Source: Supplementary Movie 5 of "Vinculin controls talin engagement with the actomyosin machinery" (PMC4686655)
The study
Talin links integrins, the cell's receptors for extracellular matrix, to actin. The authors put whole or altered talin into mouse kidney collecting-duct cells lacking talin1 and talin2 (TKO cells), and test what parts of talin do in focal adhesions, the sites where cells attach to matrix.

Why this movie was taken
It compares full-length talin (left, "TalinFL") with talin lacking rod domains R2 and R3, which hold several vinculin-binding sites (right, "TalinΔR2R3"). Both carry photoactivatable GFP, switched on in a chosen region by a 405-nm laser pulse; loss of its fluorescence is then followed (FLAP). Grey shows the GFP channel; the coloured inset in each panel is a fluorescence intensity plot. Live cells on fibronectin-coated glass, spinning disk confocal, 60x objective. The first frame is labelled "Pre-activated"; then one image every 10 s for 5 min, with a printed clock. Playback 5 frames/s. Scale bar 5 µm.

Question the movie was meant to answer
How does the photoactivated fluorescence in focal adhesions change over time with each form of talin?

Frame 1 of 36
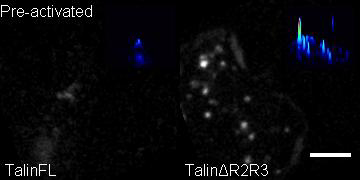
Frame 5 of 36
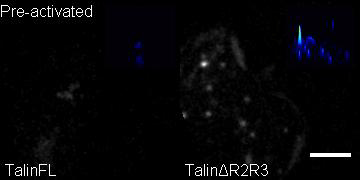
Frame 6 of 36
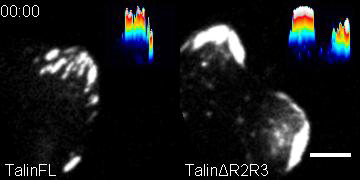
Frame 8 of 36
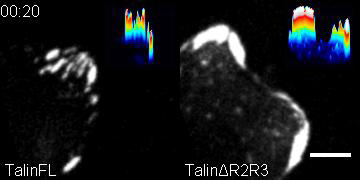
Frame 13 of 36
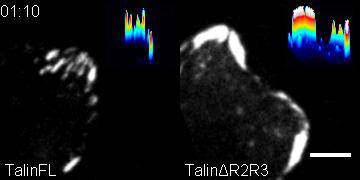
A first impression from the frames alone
Adhesion ends facing the concave edge gain marked talin while the rest of the cell disperses or loses it. Seen: the arc's upper end and the facing band tip brighten over the first 20 s to about 70 s, while the haze behind the lower band collapses and the cytosol between them rises early and then stays nearly level. The gain is therefore local and exceeds the cytosolic change. Established: free marked molecules can bind unmarked sites outside the activated region. Inference: a freed or initially free ΔR2R3 pool is captured at these ends, so a FLAP curve there mixes capture with release and would overstate residence time. A side of the adhesion may also bind talin preferentially. A small focus change is the main alternative.

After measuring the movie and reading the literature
Freed, light-marked talin appears in neighbouring adhesions
In both cells seen with the shortened talin, places just outside the laser-marked area brighten within about 10 to 80 seconds, most likely because glowing talin set free nearby binds there; leaving these places out changes the overall decay of this movie very little.

Talin swaps between adhesions and cytosol. Here a laser pulse marks talin in patches, and loss of signal is read as release. The first reader noticed ends that gain signal. That is confirmed in this cell. The upper-band tip rises from 61 to about 140 in 80 s, the arc's upper end from 18 to 56 in 40 s, an isolated edge spot from 7 to 48 in 30 s, while nearby cytosol gains about 16 and the haze behind the lower band falls from 104 to 42 in 20 s. Nothing shifts over this time.

Cause is not tested directly: no distant activation, second marker or binding mutant is available. The location also needs narrowing. The far end of the lower band and a patch at the left border gain too, so facing the concave edge is not the rule. Nor does every rim gain: the upper band's left tail falls from 58 to 45-50.

Weak signal before the pulse shows that the tip and arc already existed. Relative to it, signal differed about 18-fold between these segments at 0 s and 2.6-fold at 5 min. This is what exchange into under-marked sites predicts, but the map is faint, bright cores are clipped, and loss from bright segments adds to the levelling. Talin is stated elsewhere to enter adhesions from the cytosol; that route is inferred here.

Across 18 panels, 3 show dark structures that brighten and stay: 2 of 2 ΔR2R3 cells and 1 vinT12 plus talinFL-ABS2mut cell. None of 4 TalinFL panels does so clearly, nor the one ΔR2R3-ABS2mut panel. Because scaling and activated areas differ and gain scores overlap (0.062 for the second ΔR2R3 cell, 0.050 for one TalinFL cell), constructs cannot be ranked. In the repeats there is no pre-pulse map, so growth of new adhesions is not excluded there.

The warning about residence time is right in kind but small in this cell: leaving out the gaining ends changes the fraction left at 5 min from 0.47 to 0.45, on clipped data. The paper's averaged ΔR2R3 curve stays near 1.0 for 20-30 s (Fig 3e); capture or detector clipping could do this.

The source reports loss only in the text and figures opened. A later model of its data already includes entry and exit. What is left is a visible example of expected exchange, in two ΔR2R3 cells. Activating a distant patch, unsaturated and with a second-colour marker, would settle it.

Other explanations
1) Focus change: ~4%. Against: some structures rise while others fall, and a second cell repeats it. The sharpness test is weak (clipped edge), no second colour in this movie. 2) New adhesion growth, sliding or edge movement: ~8%. Against in the main cell: pre-activation outline of tip and arc, no early shift. Not excluded for the isolated spot, nor in Suppl. 7 and 8. 3) Lateral movement of talin along membrane or adhesion: ~6% as main cause; possible for the contiguous tip, less so for the separated spot. 4) Slow fluorophore maturation or activation by the 488-nm laser: ~2%; pre-activation frames dim rather than brighten. 5) Special affinity at ends facing the concave edge: not needed, since other places gain, but not strictly excluded (~5% as an addition). Against my own reading, the ratio to the pre-activation map is at times as high or higher at the tip and isolated spot than at a neighbour (tip 7.4 vs band 7.0 at f13, band clipped; spot 13.4 vs tip 5.2 at f9), so I withdraw my earlier statement that the tip never exceeds its neighbours.

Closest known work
Nearest: PMC12088951 (passages opened), which models entry and exit rates from this paper's FLAP data, including ΔR2R3. Same: two-way exchange of the same protein. Different: one region, no spatial capture at unmarked sites. Left as new: only the visible landing beside the patch, in 2 ΔR2R3 cells. PMC4686655 (source, opened): loss only. PMC8149821 (passages opened): states talin enters adhesions directly from cytosol; not ΔR2R3. PMC2627934 (passages opened): diffusion and exchange of paxillin and vinculin in and around adhesions by FRAP; not talin. PMC8007706 (passages opened): FLAP of PA-GFP talin, paxillin, integrin in single adhesions; passages read report loss. PMC6639384 (passages opened): dynamics depend on adhesion location and orientation; not talin. PMC5910415 (abstract only): FRAP/iFRAP analyses simplify reaction-diffusion.

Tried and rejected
Concave-edge specificity: not supported. A rule that every patch rim gains: not supported, upper band's left tail falls. Drift as cause: rejected. Focus: unlikely, weakly tested. Large bias of FLAP: found only 0.02-0.04. Ranking constructs by gain score: dropped, scores overlap and scaling, size and activated area differ; some hits, e.g. Suppl. 9 TalinFL, reflect haze clearing around adhesions. Zyxin-marked adhesions outside the box in Suppl. 2: first mask contaminated, repeat too near red bleed-through. Literature searches found no direct report of capture by neighbours; titles and abstracts only.

